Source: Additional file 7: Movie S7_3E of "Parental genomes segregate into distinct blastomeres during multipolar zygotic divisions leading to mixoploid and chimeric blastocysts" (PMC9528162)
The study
The authors examine how the maternal and paternal genomes are distributed to the daughter cells (blastomeres) at the first division of the zygote. They combine single-cell genotyping of embryos with live imaging of bovine zygotes made by in vitro fertilisation.

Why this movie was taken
It is one of a set of live recordings used to follow chromosomes, spindles and cytokinesis directly. The zygote was injected at the pronuclear stage with mRNAs for H2B-mCherry (magenta, chromatin) and EGFP-MAP4 (green, microtubules); no other treatment is stated. It was embedded in a Matrigel/medium mix at 38.5 °C. One view, both colours merged. Stacks of about 100 µm (z-step about 1 µm) were taken every 10 min for up to 12 h, by light sheet or spinning disk microscopy (the paper's legend does not make clear which was used here). No clock or scale bar is visible in the two frames checked; some movie frames are repeats.

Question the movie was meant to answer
How do the pronuclei, chromosomes and microtubules behave through the first division, and what does each resulting cell contain?

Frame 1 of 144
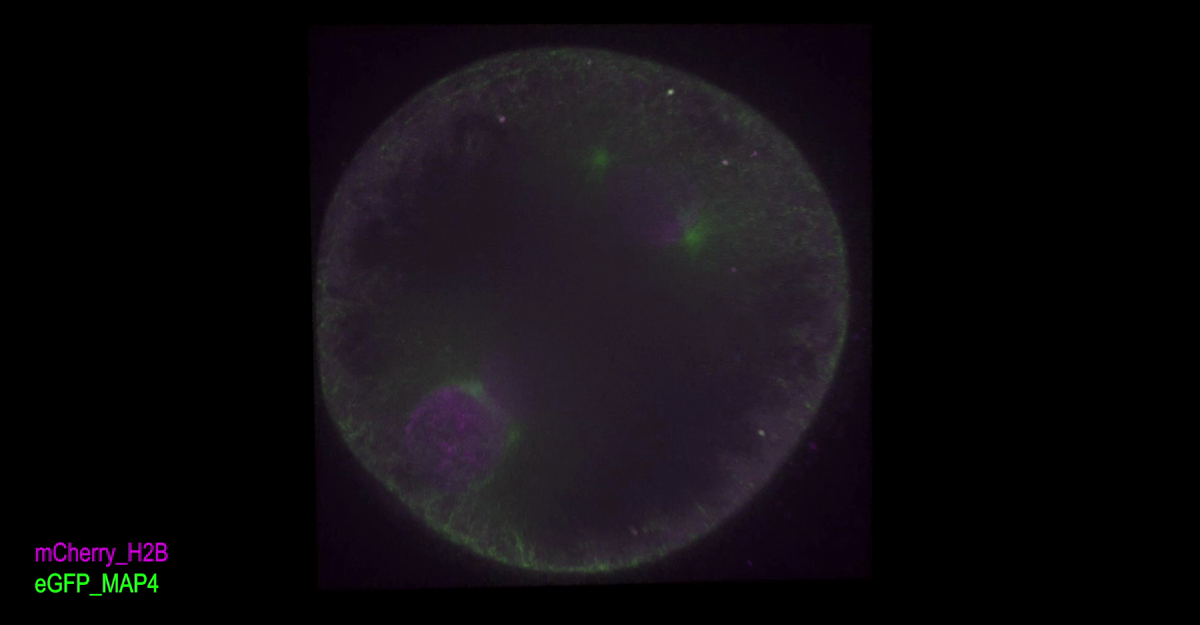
This is a bovine zygote, a single large cell that must bring together two separately packaged genomes. Normally the egg and sperm each supply a pronucleus, and in cattle the sperm also brings the centrioles. The resulting centrosomes grow microtubule asters that draw the pronuclei together and usually end up near the spindle poles. Bovine zygotes often build a separate spindle around each parental genome (PMC8563290), so the number and position of pronuclei and centrosomes could decide what each daughter inherits. H2B-mCherry reports chromatin and EGFP-MAP4 reports microtubules, so the recording can test that directly.

The zygote is still in interphase or very early prophase and undivided. A round pronucleus near the cortex keeps a smooth outline and holds diffuse, mottled H2B, so its envelope is probably intact and its chromosomes are not yet fully condensed. On its inward-facing side, two MAP4 patches, probably centrosomes, are joined by a thin microtubule seam. Dim H2B continues beyond that seam on the inward side only, so a second pronucleus may lie against the first, at another depth, with the centrosomes at their interface. Across the cell, two more asters radiate microtubules, one beside faint H2B that is probably another pronucleus mostly out of focus. The genomes are therefore not all gathered together. Four microtubule foci exceed the usual pair, which raises the possibility of extra sperm centrosomes, though acentriolar foci could look similar. A fine microtubule meshwork lines the cortex.

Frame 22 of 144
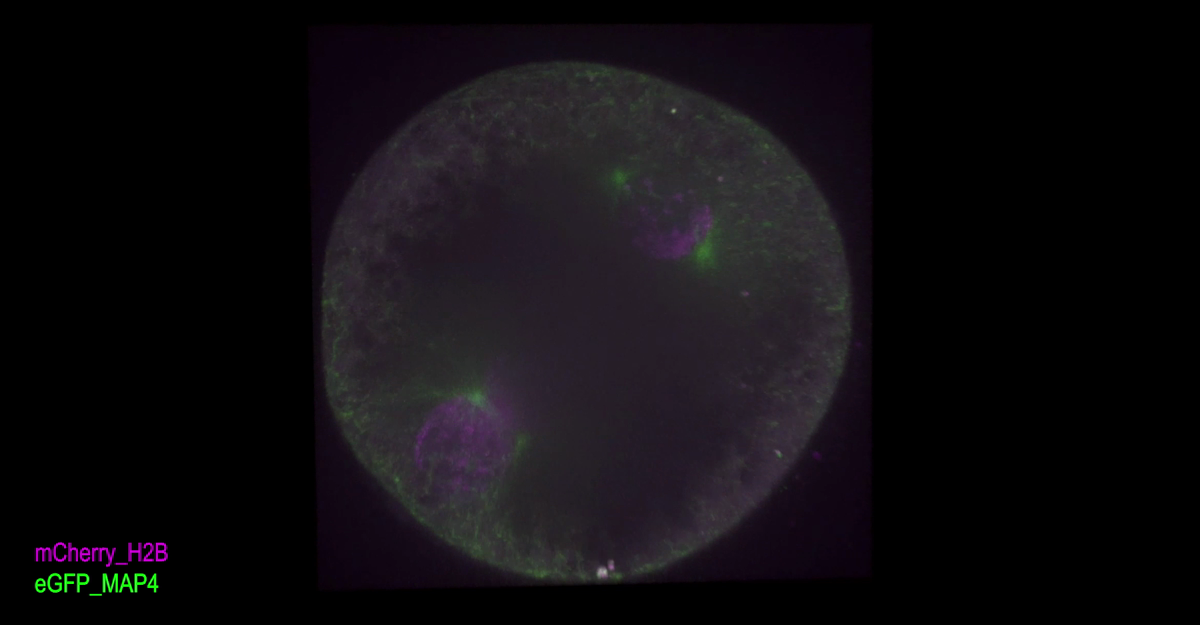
The zygote is moving into prophase: both clearly outlined pronuclei are condensing their chromatin, but the two remain far apart. In the pronucleus near the cortex, H2B gradually resolves from diffuse mottling into strands and a brighter rim along the cortex-facing side. It keeps a round outline, so its envelope has probably not broken down.

The faint H2B across the cell is now confirmed as a second pronucleus coming into focus, with patchy chromatin flanked by two asters. Its H2B is densest beside the stronger aster. In other bovine zygotes, chromatin gathers near centrosomes before envelope breakdown, which may be happening here, although a partial optical slice could exaggerate it. The cortical pronucleus shows no such gathering.

MAP4 strengthens at one focus on the cortical pronucleus, and microtubules fan out from it, consistent with centrosome maturation. Each chromatin region thus has its own pair of foci, which could build two separate spindles. The dim H2B beyond the cortical pair persists and brightens a little, always on the inward side of the microtubule seam. That favours a third pronucleus apposed to the cortical one at another depth, which would fit two sperm having entered, although one deep or tilted pronucleus is not excluded.

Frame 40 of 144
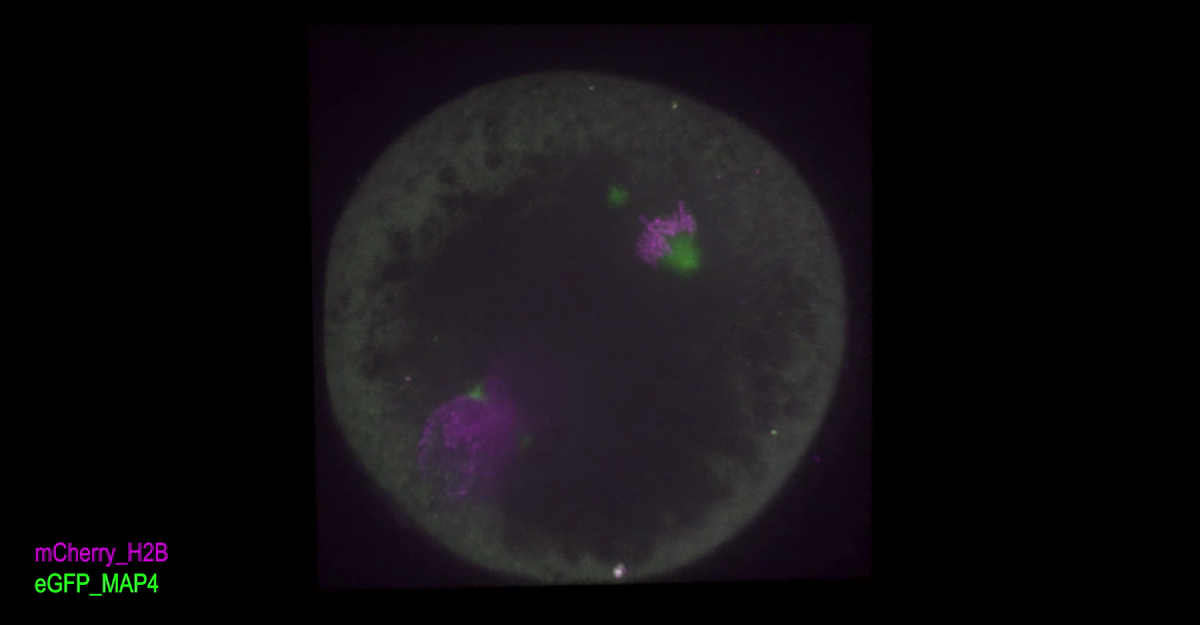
The zygote is entering mitosis, but its pronuclei are not keeping step. The far pronucleus first resolves its chromatin into separate rod-like chromosomes. Its round arrangement then collapses quickly late in the interval, so its envelope has almost certainly broken down. MAP4 swells at the stronger neighbouring focus, and the chromosomes now cap that focus with arms pointing away. The other focus stays small and detached, so this looks like a one-sided early spindle, although further microtubules could lie out of plane.

The cortical microtubule meshwork disappears as MAP4 turns diffuse in the cytoplasm, just before the far chromosomes collapse. That fits cell-wide mitotic kinase activity dismantling the interphase array while centrosomes nucleate spindle microtubules.

The cortical pronucleus lags: its H2B forms strands but keeps a broadly rounded outline, with only small MAP4 foci beside it. The H2B beyond its inward side brightens only slightly, about as much as the pronucleus itself, so a third pronucleus remains plausible but gains no new support. The genomes remain apart, favouring separate spindle assembly.

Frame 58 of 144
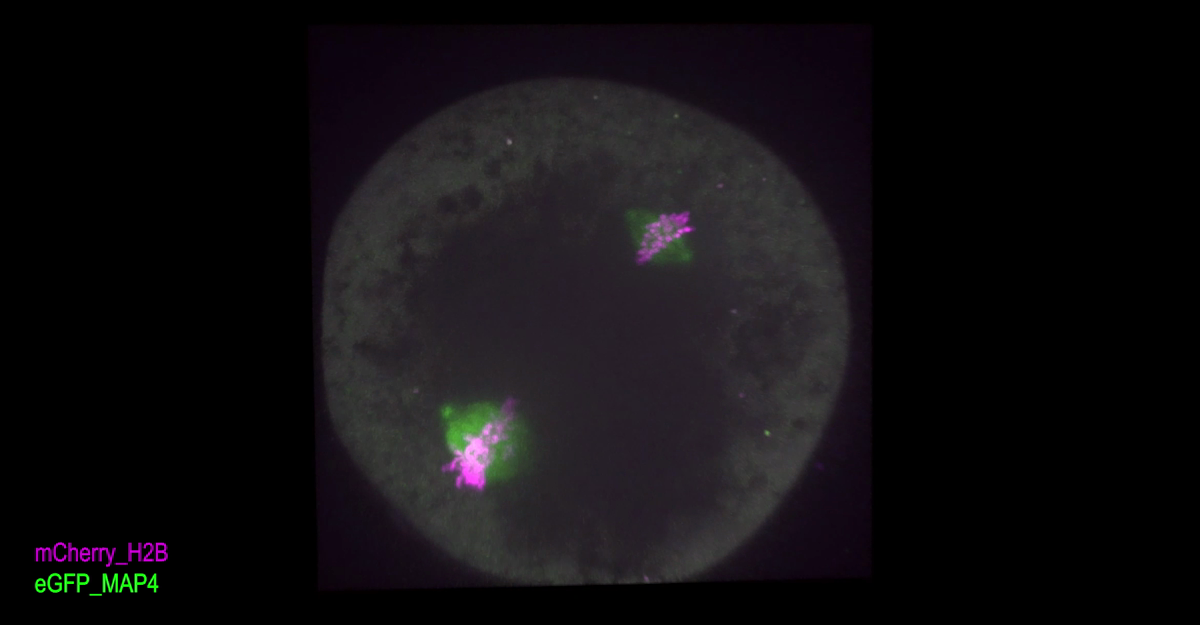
The zygote is now building two separate spindles in one cytoplasm. At the far pronucleus, microtubules from the previously detached focus reach the chromosomes, and the group narrows from a loose cluster into a plate between two poles. This is congression by motors and kinetochore fibres, and it shows that the one-sided stage was only a step toward bipolarity.

The cortical pronucleus stays round at first, then collapses abruptly, so its envelope broke down later. Its strands are pulled toward a fast-growing MAP4 mass, consistent with microtubules gaining access to chromatin. The chromosomes now form a ragged band between two broad halves of the spindle, with most H2B at the cortical end and loose arms still outside, resembling prometaphase.

The inward H2B haze has become continuous with this band, so a third pronucleus may share this spindle, though it could be the same pronucleus out of focus. The spindle axes are roughly parallel. Neither spindle shows anaphase, perhaps because the checkpoint is still restraining it.

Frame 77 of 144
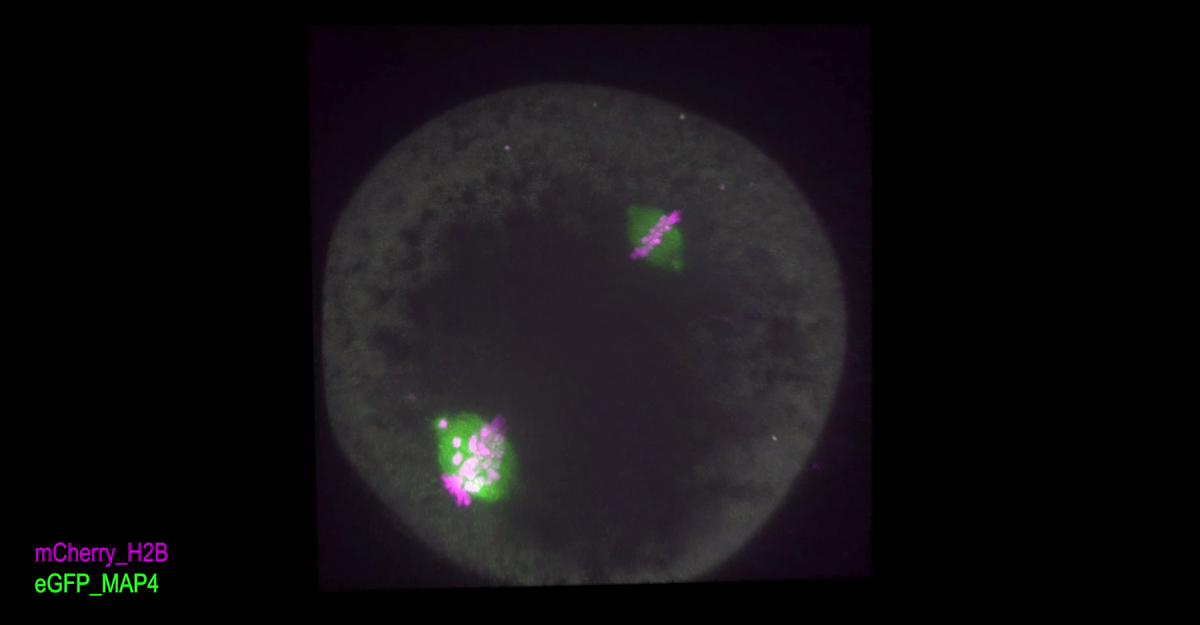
The two spindles are now progressing differently in shared cytoplasm. The far spindle completes congression: its chromosomes tighten into a thin, straight plate midway between two opposite poles, as expected once most sister kinetochores are pulled from both sides.

The cortical spindle does not reach this state. MAP4 intensifies, yet the ragged band loosens into separate, compact chromosomes scattered through the microtubule mass, while a clump persists at its cortical edge. An H2B spot appears at the small outlying MAP4 focus and stays there, with other chromosomes stranded between it and the band. These are probably chromosomes held near one pole by one-sided or faulty attachments, although a tilted spindle would exaggerate the scatter. The clean two-halved layout I described earlier is less convincing now, and extra poles or chromosomes are possible.

Neither spindle enters anaphase. Misaligned cortical chromosomes could sustain checkpoint signalling, but whether that also restrains the far plate is unclear; in fused cultured cells, such inhibition stays largely local.

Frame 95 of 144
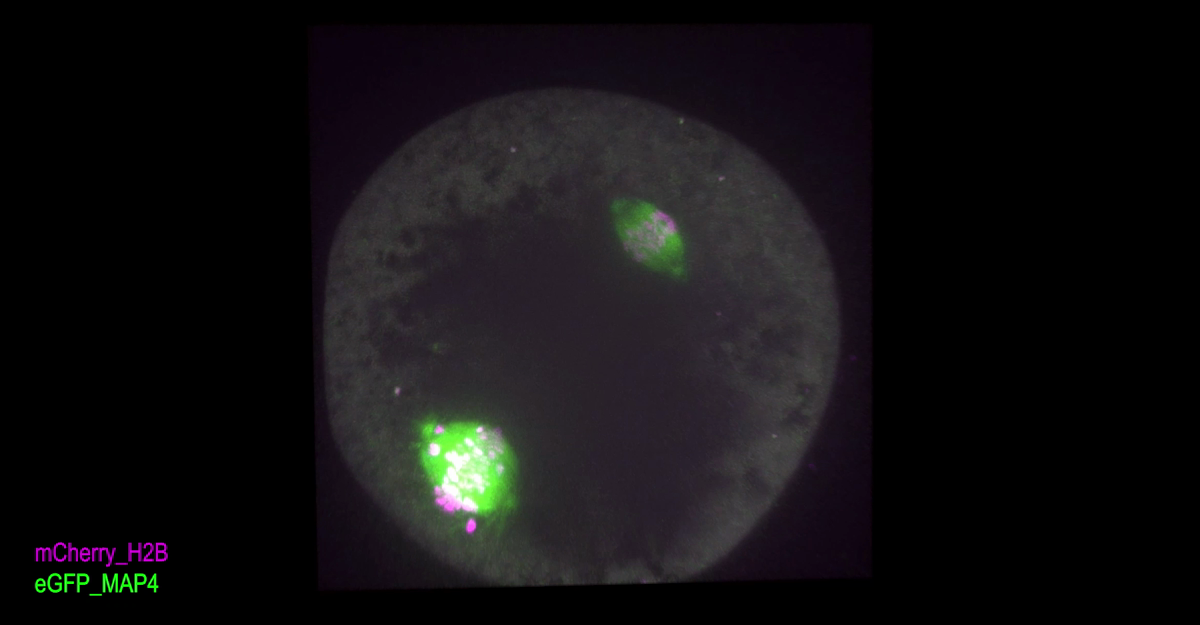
The far spindle appears to enter anaphase at the end of this interval, while chromosomes in the cortical spindle remain unaligned. Its tight plate holds for most of the interval, then the H2B band abruptly becomes nearly twice as thick and diffuse as the spindle lengthens by about a sixth and tapers toward its poles. That speed fits separase cutting cohesin, although two cleanly separated chromatid sets are not yet visible and a tilt of the plate could mimic the broadening.

The cortical spindle accumulates more MAP4 and widens without forming a single plate. Chromosomes remain near its outlying focus, and one leaves the clump at the cortical edge and drifts beyond the main microtubule mass. It probably lacks stable attachment and risks being lost or forming a micronucleus. Finally, chromatin spreads through the spindle and wispy microtubules extend outward, perhaps because anaphase is starting here too. If so, a shared drop in Cdk1 activity may be driving both spindles despite the misalignment; if not, checkpoint inhibition is remaining local.

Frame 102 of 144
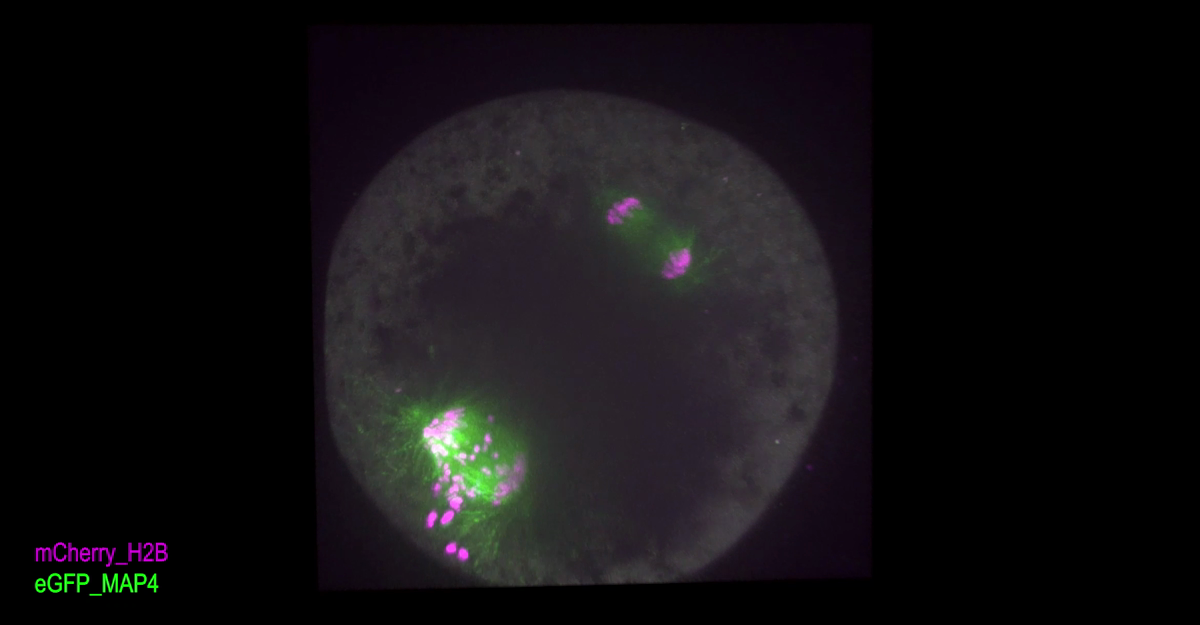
Both spindles are now in anaphase, so the anaphase trigger has reached the whole cytoplasm. At the far spindle, the broadened H2B resolves into two facing chromatid sets, with arms trailing toward the midzone. The sets then move further apart and compact while MAP4 dims through the spindle, including the zone they leave behind. Kinetochore fibres run from the chromatids out to the poles, so this central dimming points to thinning of the overlapping midzone microtubules, or to less MAP4 on them.

The cortical spindle begins anaphase at about the same time despite its misaligned chromosomes. One chromatin mass gathers near the outlying pole and another on the opposite side, but many small bodies lag between them and a trail extends toward the cortex, so segregation is grossly unequal and perhaps multipolar. The stray chromosome beyond the spindle becomes two adjacent bodies, probably sister chromatids freed by separase but not pulled apart.

Long astral microtubules now spread outward, consistent with falling Cdk1 activity. The near-synchrony does not rule out local checkpoint restraint. In fused cultured cells, the first spindle to enter anaphase sets off its neighbour within minutes, even when the neighbour still has unattached kinetochores, so the far spindle may have triggered the cortical one. A weak checkpoint, as reported in mouse embryos (PMC10965688), would also fit. No cleavage furrow is visible yet.

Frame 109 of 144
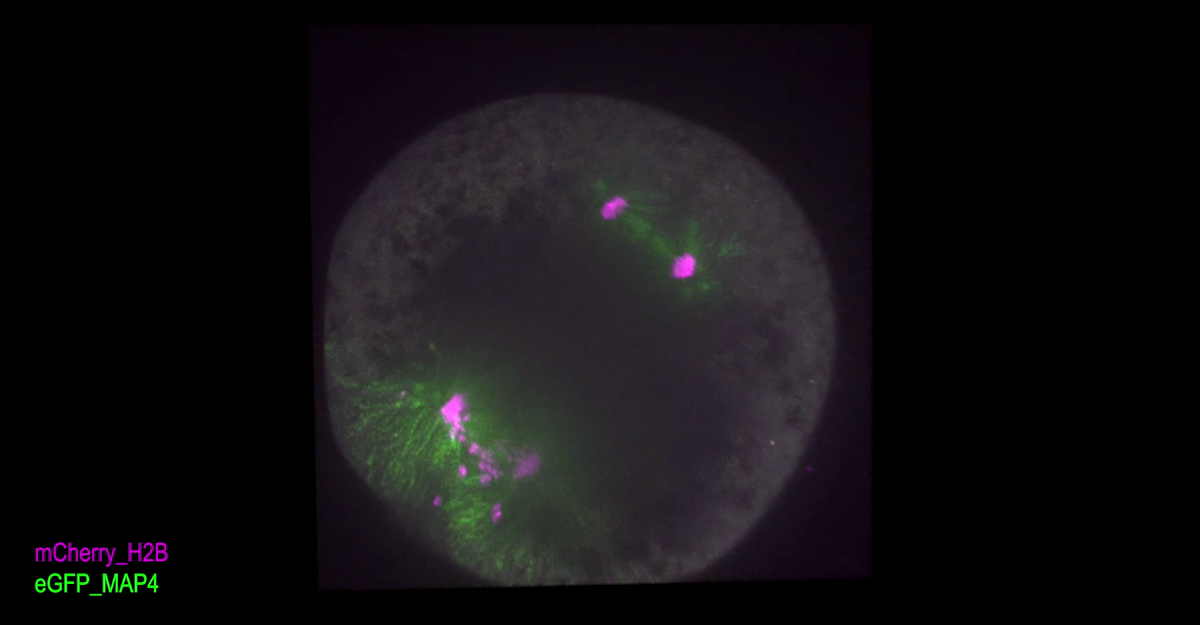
The zygote is passing from anaphase into early telophase, dismantling both spindles and giving their microtubules over to asters. At the far spindle, the two chromatid sets move further apart and compact into dense, even-looking masses. A thin microtubule bundle remains between them, probably the central spindle, and fine astral fibres appear around both ends.

The cortical spindle loses most of its MAP4 while long fibres sweep toward the cortex as two fans, supporting the idea of falling Cdk1 activity. Its chromatin condenses into a dense mass at the outlying pole and a dimmer one opposite, which is probably partly out of focus. A chain of chromosomes trails from the first mass into a separate cluster between them, so segregation is failing rather than merely late. The likely sister pair near the cortex shifts inward but stays together. These strays could form micronuclei, though no envelopes are visible yet.

The cell outline remains unfurrowed; the expanding asters may be positioning future furrows.

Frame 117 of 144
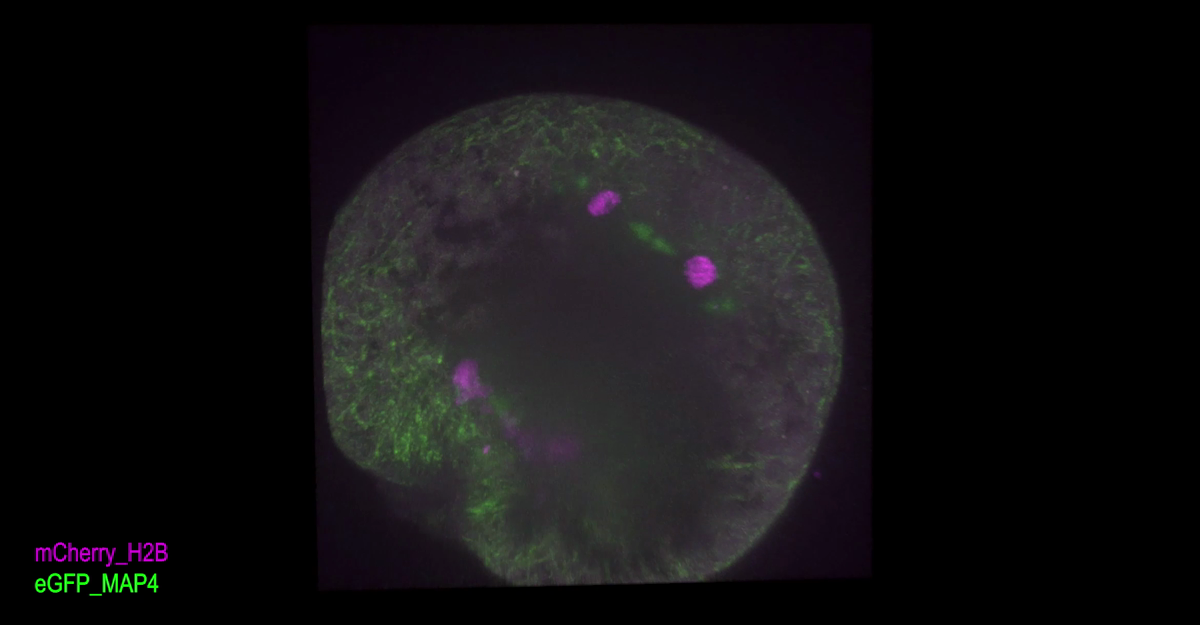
The zygote has begun cytokinesis, with a one-sided furrow cutting in beside the cortical spindle. The cortex dents slightly at first, then indents deeply between the two microtubule fans, where MAP4 is sparse. This supports the idea that asters position the furrow, probably by directing RhoA and actomyosin to the zone between them. No furrow is visible beside the far spindle.

At the far spindle, the chromatid sets move further apart, swell and become mottled, one nearly round, suggesting decondensation and nuclear reassembly. MAP4 between them shortens into two aligned bars with a gap, as in a maturing central spindle whose overlap zone excludes MAP4 or is hard to label.

The cortical chromatin stays joined by a smeared bridge, and one small stray lies ahead of the furrow, so chromatin could be trapped or unequally partitioned. The likely sister pair fades to a faint, out-of-focus patch but can still be followed drifting inward on the far side of the furrow, so both chromatids are probably bound for the same daughter. A MAP4 meshwork returns along the cortex, consistent with mitotic exit restoring an interphase-like array.

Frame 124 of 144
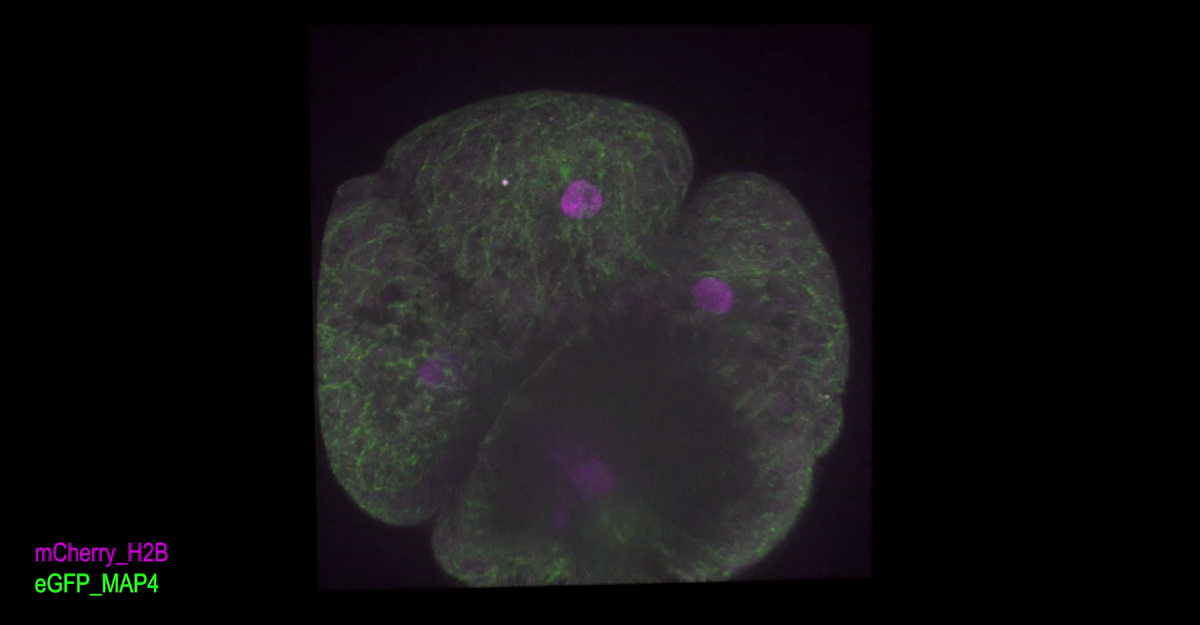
The zygote is cleaving into at least four lobes at once, the expected result when two spindles leave four asters in one cytoplasm. The cortex first dents between the far spindle's two nuclei, then several furrows deepen abruptly. One separates these sister nuclei and another extends the earlier cut beside the cortical spindle. A third divides territories belonging to different spindles, much like the Rappaport furrows that form between neighbouring asters in other embryos. Separation of the remaining pair of lobes is unclear, so complete abscission is not established.

The far spindle's chromatin swells into two round nuclei, one with a dark nucleolus-like gap, and its midzone MAP4 shrinks to a wisp near the furrow, probably as the central spindle is compacted. The cortical products instead remain patchy or irregular. The smaller H2B body beside one mass lies at the end of the path taken by the likely sister pair, so it is probably that stray chromosome, carried whole into one daughter and left outside the main mass. The bridge and the stray ahead of the furrow are no longer visible; whether they were cut, incorporated or left the focal plane is unresolved. Branching MAP4 networks now fill the visible lobes, supporting a return to interphase.

